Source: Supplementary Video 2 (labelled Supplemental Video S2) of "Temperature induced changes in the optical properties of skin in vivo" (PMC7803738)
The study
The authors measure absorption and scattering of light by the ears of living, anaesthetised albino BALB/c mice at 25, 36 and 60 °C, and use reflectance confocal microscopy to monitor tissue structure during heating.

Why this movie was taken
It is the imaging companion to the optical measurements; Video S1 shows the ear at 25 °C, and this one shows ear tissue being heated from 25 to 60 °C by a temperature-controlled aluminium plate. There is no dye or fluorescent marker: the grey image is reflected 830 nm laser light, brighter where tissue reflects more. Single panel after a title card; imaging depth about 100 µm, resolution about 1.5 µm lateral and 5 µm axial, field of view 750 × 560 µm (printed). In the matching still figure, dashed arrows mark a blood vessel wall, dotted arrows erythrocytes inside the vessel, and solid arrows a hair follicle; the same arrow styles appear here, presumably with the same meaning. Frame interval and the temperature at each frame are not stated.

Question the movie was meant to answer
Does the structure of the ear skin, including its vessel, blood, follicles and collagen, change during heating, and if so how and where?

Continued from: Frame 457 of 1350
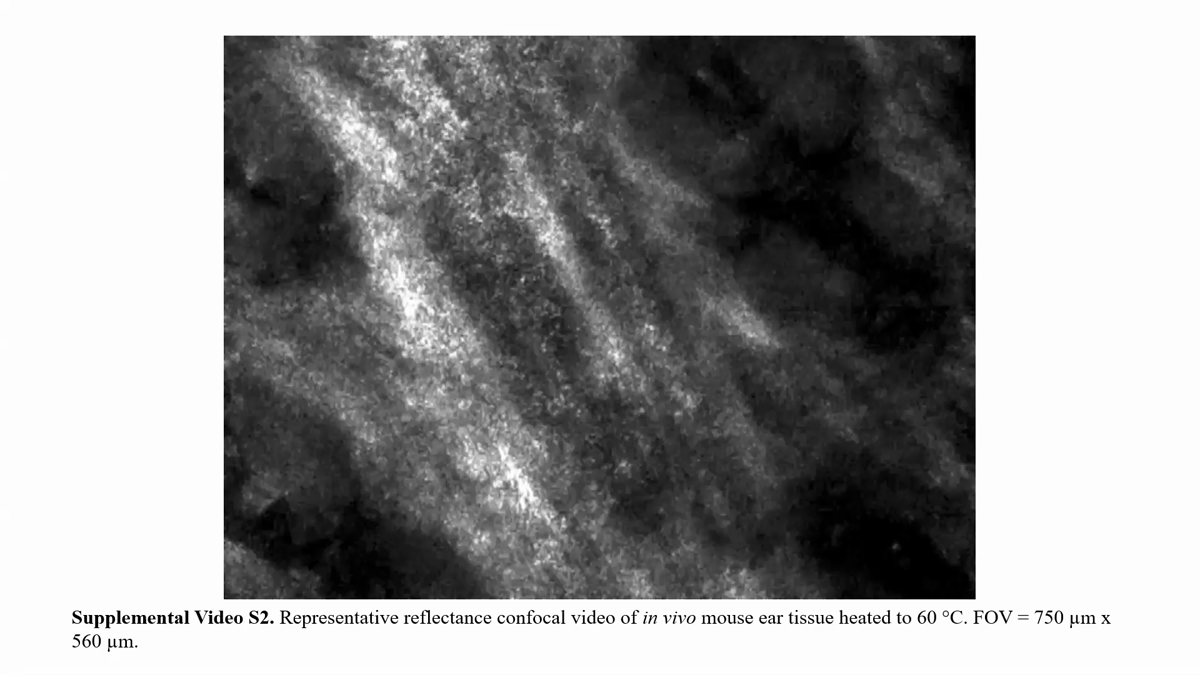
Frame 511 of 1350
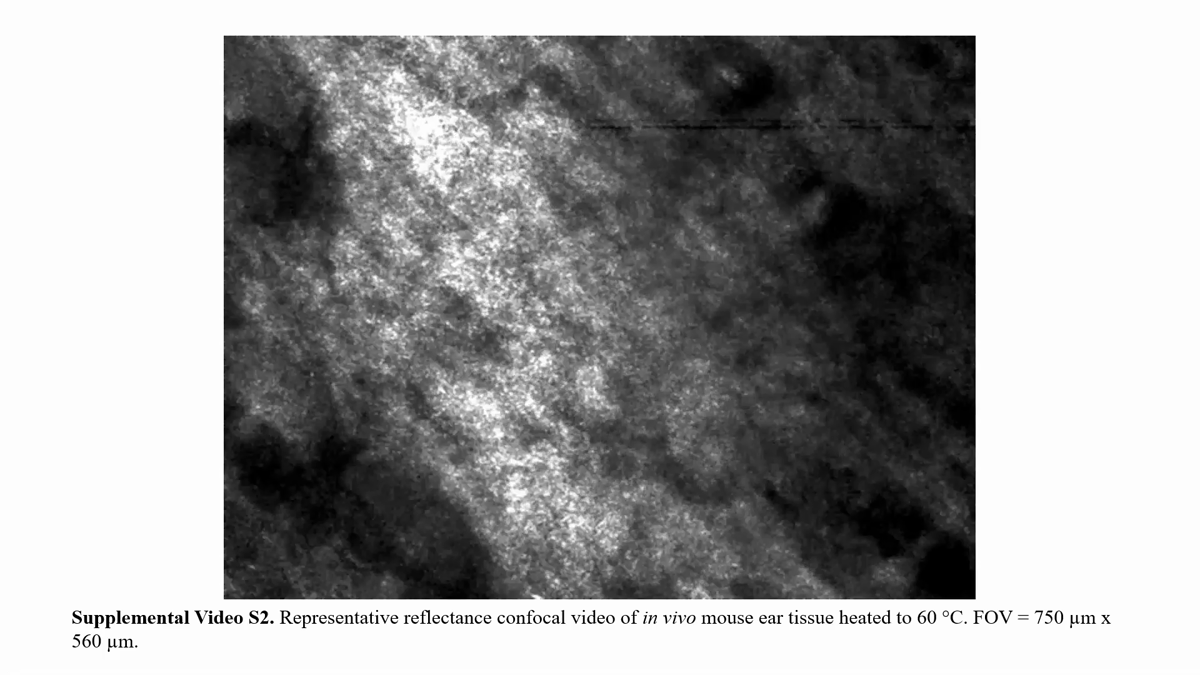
The dermis around the candidate vessel is already changing before the bands are lost. At first the tissue moves only a few micrometres and the lane keeps its width while its specks rearrange, consistent with moving erythrocytes. Bands, lane and dark compartments then slide together, faster at each view and 25–30 µm in all, while parts of the bands brighten and broaden and the specks in the lane become more reflective, slightly blurring its borders. The mesh replaces both as the slide peaks, and carries on about 25 µm the same way while slowing.

The change therefore has a lead-in, and motion and brightening grow together. Heat could produce both, since warmed erythrocytes can round up or clump and swelling tissue would move and scatter more. However, the dark compartments beside the vessel also change texture, and an ear drifting through the focal plane would do the same.

This is the same footage as the earlier passes, so it adds detail rather than a new event. Vessel closure and collagen coagulation both remain unproven.

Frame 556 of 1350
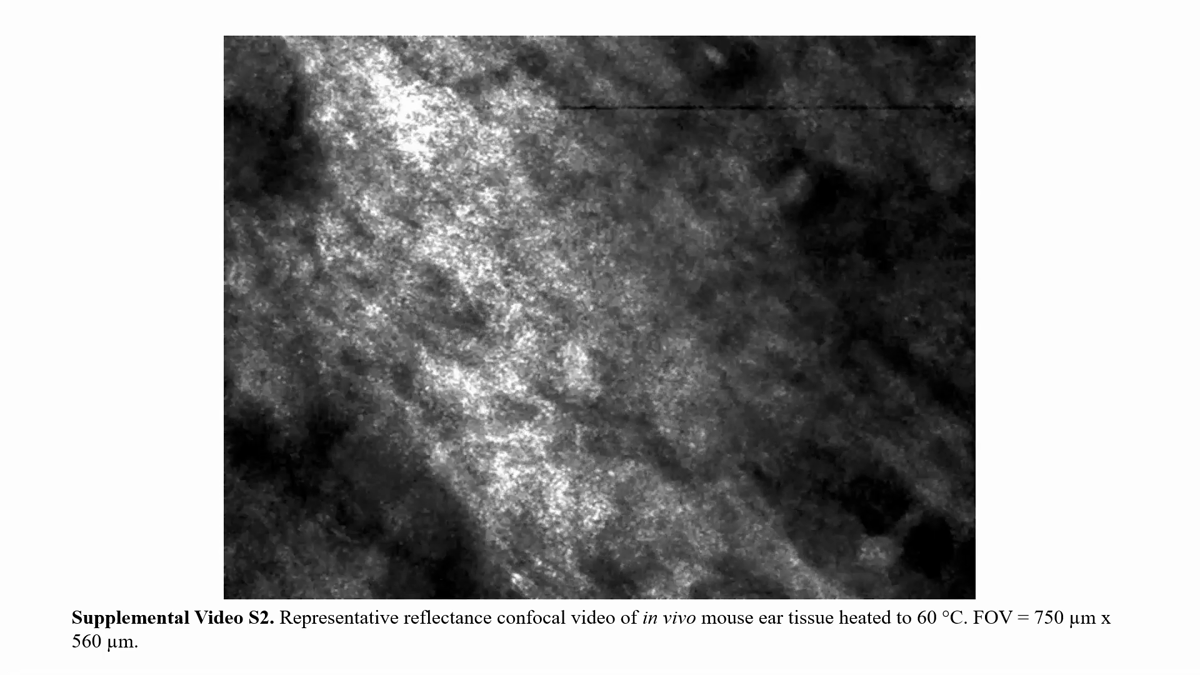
The dermis keeps sliding on the plate as one sheet, its collagen scaffold intact. The mesh, its central pocket and bright oval, and the probable follicles beside it all shift the same way by roughly 30 µm. The slide slows almost to a stop around the middle of the interval and then resumes briefly, so the ear settles unevenly. Landmarks roughly keep their spacing and the mesh stays coarse, whereas collagen shrinking from heat should draw them together and smooth the texture. Thermal expansion or relaxation of the whole ear is likelier, though matrix changes of about 1% could be hidden by the movement.

A small reflecting patch beside the two dark ovals near the lower follicle brightens, and the lower mesh looks slightly more stranded. A drifting focal depth probably explains both; the ovals may be follicles or glands cut obliquely. The mesh does not brighten overall, so rising scatter from coagulation is not evident. This is still the replayed clip, and no lumen is visible from which to judge flow.

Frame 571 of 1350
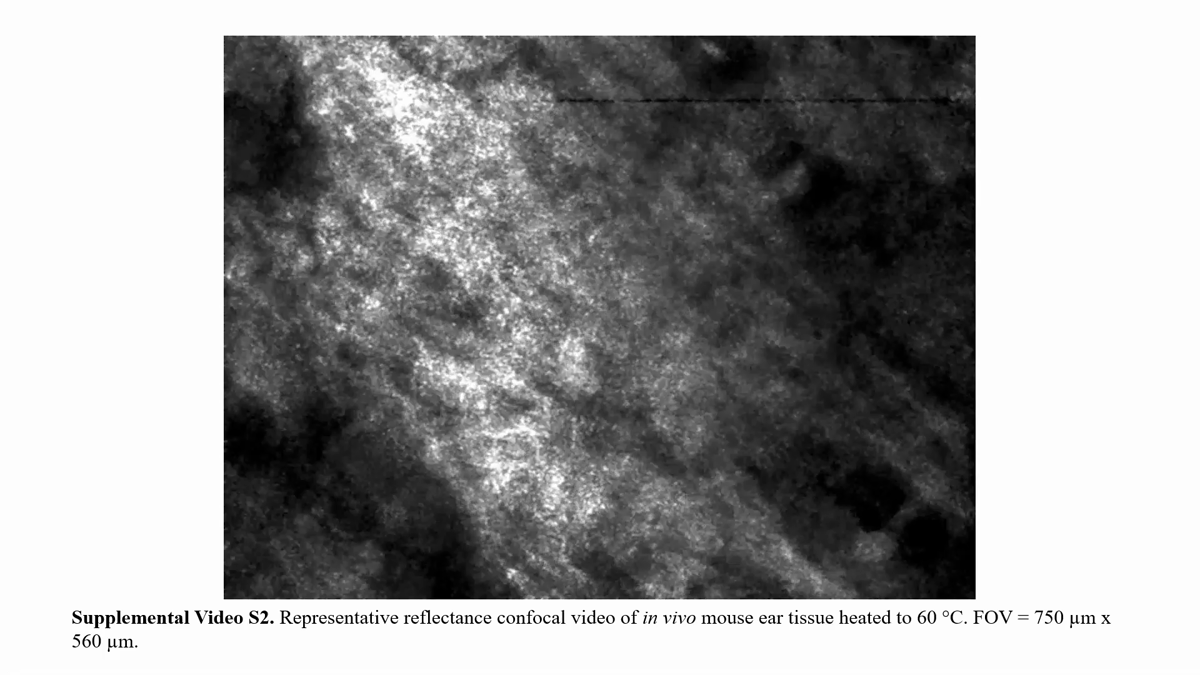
The dermis is almost at rest, its collagen scaffold still intact. The mesh, the bright oval within it and the probable follicle structures beside it creep only about 5–7 µm the same way, a little slower than before. That fits the tail of whole-ear settling.

The mesh shows slightly more oblique strands, and its central pocket separates more clearly into two dark spots without widening. The upper follicle's reflecting core and the reflecting patch beside the lower dark ovals keep their brightness. Such small changes fit a drifting focal depth better than oedema or melting collagen, which should alter the matrix more generally. The brightest area does not spread, so coagulation remains unsupported. With no lumen in focus, nothing new can be said about flow.

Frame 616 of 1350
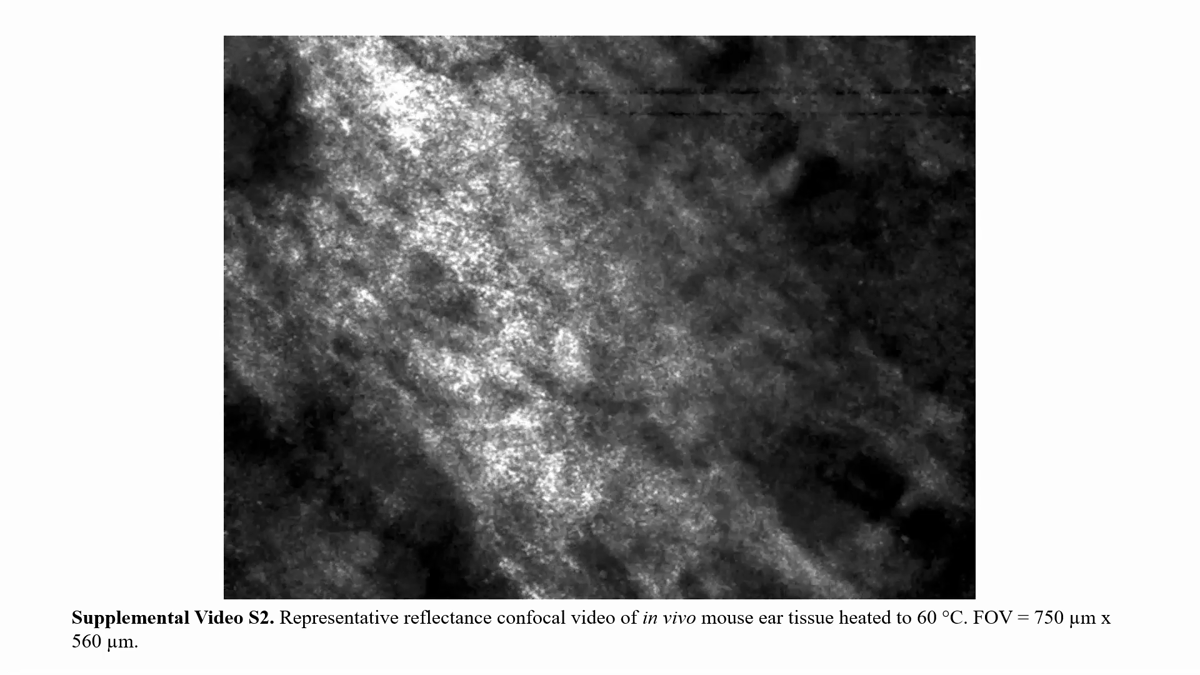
The dermis is essentially at rest on the plate, and its collagen scaffold shows no progressive heat damage over this interval. The mesh and its bright oval creep together by only about 10 µm, keeping their spacing, so the collagen is not measurably contracting.

The main change is within the mesh. About midway, its paired pockets become two distinct dark spots as one of them darkens, and a narrow dark cleft below the bright oval becomes easier to trace. These features then persist without clearly widening. They are probably gaps between collagen bundles, or small vessels, coming into better focus. Oedema could part the bundles too, but it should keep enlarging the gaps. Later, the reflecting patch between the two dark ovals near the lower follicle dims, while the upper follicle's core brightens, which again favours a small depth drift.

The same changes occurred about 180 frames ago with the same fine texture, so this is the replayed clip rather than later heating. Blood flow remains unassessable.

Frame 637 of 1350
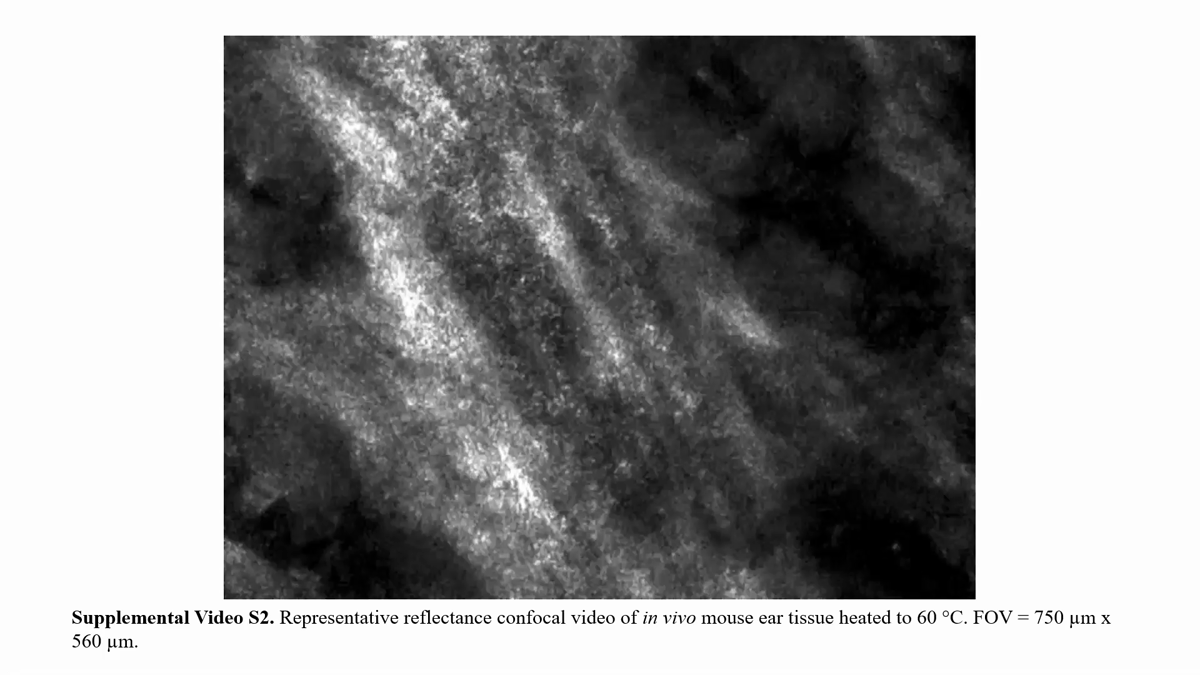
The dermis ends this pass with its collagen mesh at rest. The paired pockets, the narrow cleft and the bright oval hold their positions and spacing until shortly before the end, so neither matrix contraction nor swelling is measurable. No part of the mesh shows the rearranging specks seen earlier in the lane. That could mean blood has stopped, but a vessel lying outside the focal plane would look the same.

The banded architecture then replaces the mesh, with the grainy candidate vessel between its reflecting borders at about the earlier width. This is the third such return at a spacing of roughly 180 frames, so it is almost certainly the clip restarting, not tissue recovering or a vessel reopening.

If the clip runs from cooler to hotter, the quiet mesh is its latest recorded state: a patchy, fibrous dermis without a uniform coagulated haze. Whether heat or a depth change hid the vessel remains unresolved.

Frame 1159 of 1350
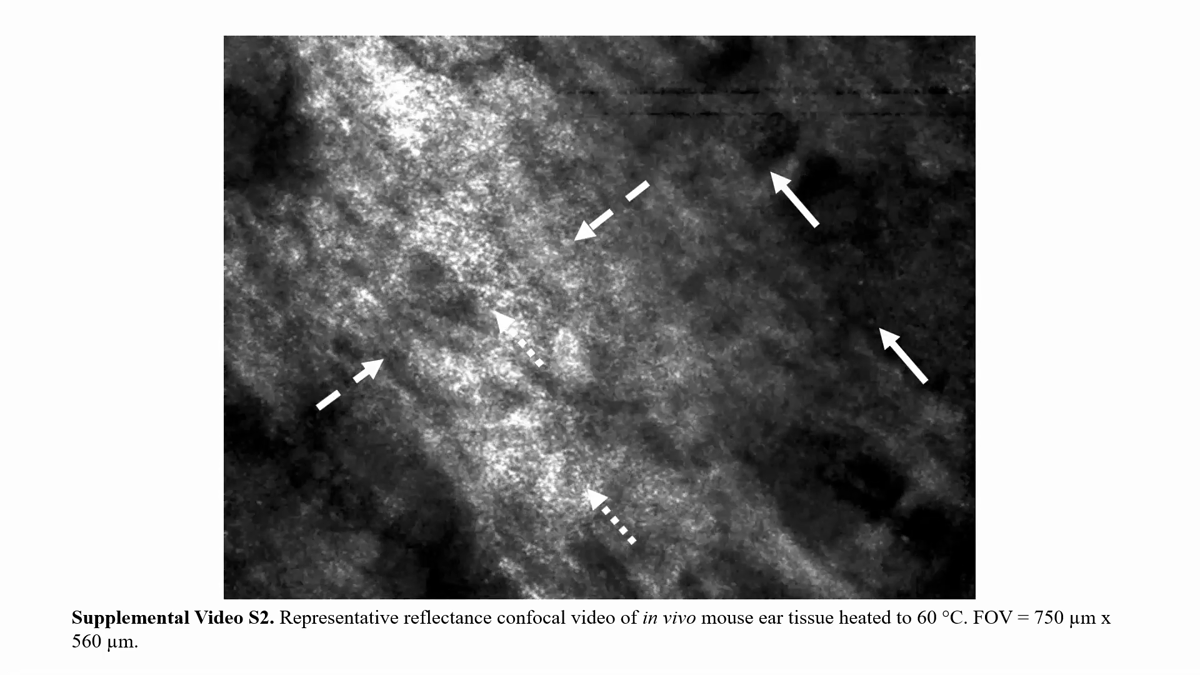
The dermis runs through the same sequence several more times in this long interval, and it ends in the mesh state, almost at rest. The banded vessel returns near frames 820 and 1000 and again gives way to the mesh, with the views in the same order, so these are further replays and no later stage of heating is added.

Arrows are added as the clip repeats: first the two erythrocyte arrows, then the two wall arrows, and last the two follicle arrows. They do not move with the tissue, and they occupy the same places as in the unheated companion movie of this site. They were therefore probably placed for the open vessel seen there. Their positions over the mesh do not show that it is packed blood, and their separation of roughly 200 µm spans wall plus lumen and is no evidence of dilation.

In the final mesh views the coarse patches, paired pockets and bright oval persist while creeping together by only about 10 µm. Flowing cells should replace one another, so this material is either blood that has stopped and coagulated or fixed matrix in another plane.

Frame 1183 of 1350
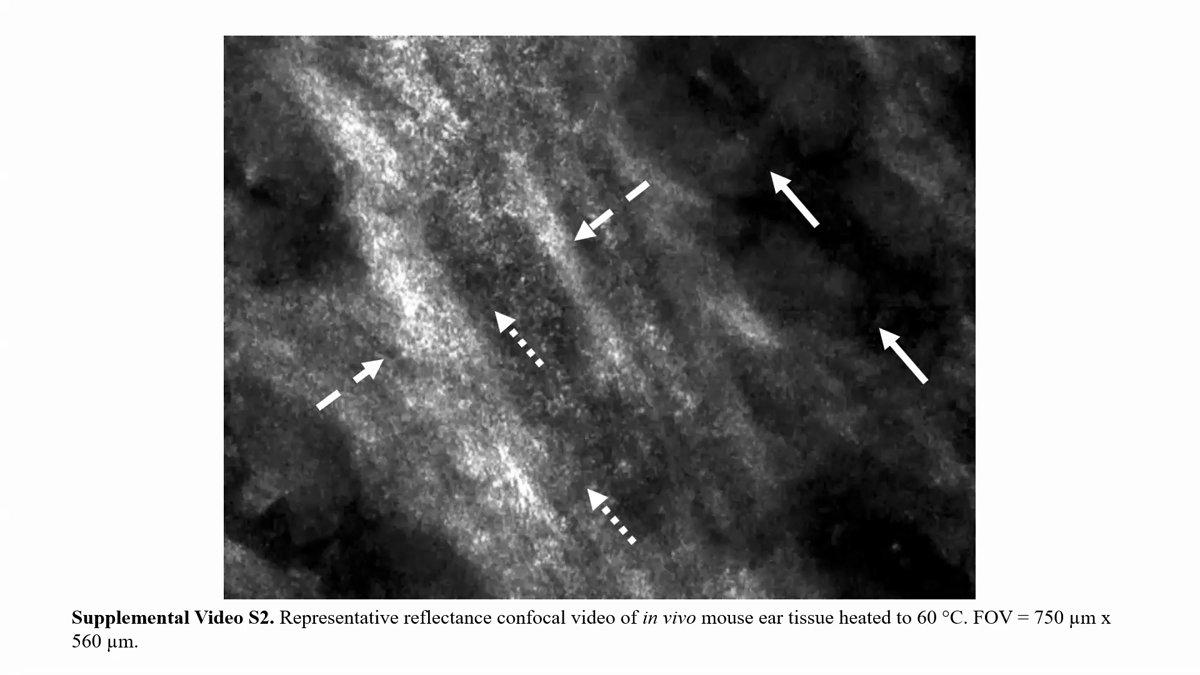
The vessel reappears in its earlier, probably cooler state, and the arrows fit its banded anatomy closely, with the dotted arrows landing on specks in or at the edge of the dark lane and the dashed arrows on the outer parts of its two bands. The lane is therefore most likely the lumen, its specks erythrocytes, and the bands the wall with its collagen sheath. In the companion movie at 25 °C the same arrows mark the same vessel, with a wider lumen and thinner walls. The solid arrows meet dark, rounded tissue that fits follicles.

Until the switch the mesh, its paired pockets and bright oval barely move, and its texture changes from view to view no more than the matrix around it, with no visible cell replacement. Stasis with coagulated blood and collagen out of the vessel's plane both remain possible. The abrupt return is another restart of the clip, not restored flow.

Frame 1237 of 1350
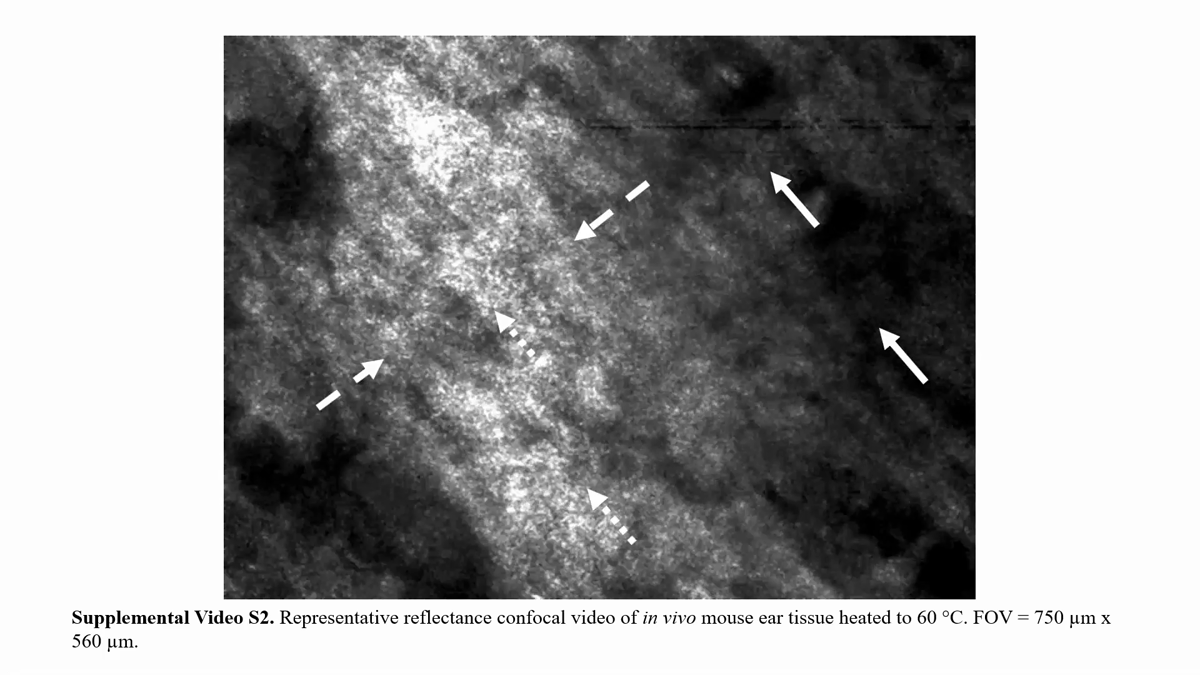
The vessel stays open and probably perfused at first, then its wall and contents change before it is lost from view. The lumen stays near 100 µm or widens slightly, so constriction is unlikely to start the change, while the specks rearrange more than the wall does, as replaced cells would. The tissue begins to slide past the fixed arrows, faster at each view, as parts of the wall bands brighten and the specks become more reflective. The mesh then covers wall and lumen alike, dims slightly and slides about 25 µm farther.

Heat could produce this order: in other work, heated erythrocytes turn spherical and aggregate into a solid mesh (PMC12266081), and their spectrin skeleton is disordered by 49–50 °C (PMC6526551). However, the follicle-bearing tissue alters at the same time, and with a 5 µm optical section a swelling or shifting ear would carry the vessel out of focus. Its dark gaps can be followed through the step, so the site is the same, but its depth may not be. Since this is the same clip replayed, lasting stasis remains unproven.

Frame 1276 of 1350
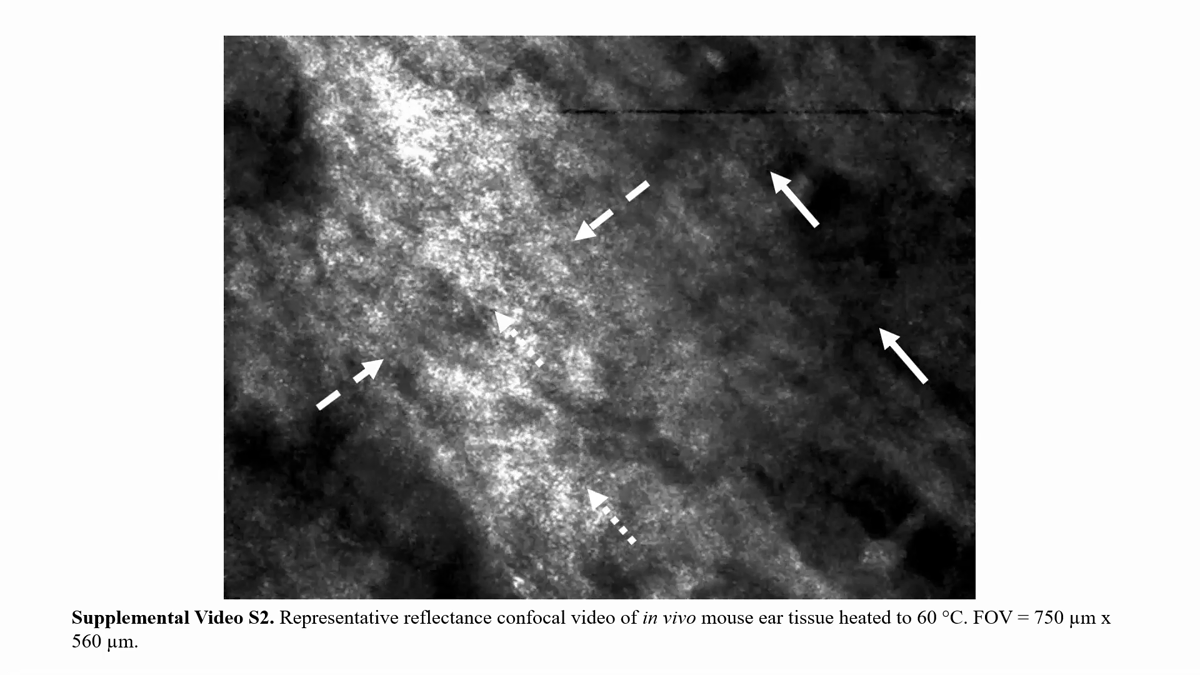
The dermis is still sliding on the plate as one sheet, and whatever now occupies the vessel's former position travels with it. The coarse bright patches, the dark gap by the upper erythrocyte arrow and the bright oval beyond it all persist and shift the same way, by roughly 25 µm, as do the follicle-bearing tissues. Flowing erythrocytes would replace one another, yet the former lumen now changes no more from view to view than the matrix beside it. This material is therefore either fixed matrix at another depth or blood that has stopped and coagulated; very slow movement cannot be excluded.

Landmarks keep their spacing to within about 1%, so strong collagen shrinkage is not evident. The mesh looks slightly more stranded, and a reflecting patch beside the dark ovals near the lower follicle brightens, while overall reflectance does not rise. That mixture favours slight depth drift over spreading coagulation. The same views appeared about 720 frames ago, four clip lengths at the 180-frame spacing, so this is the replay, not further heating.

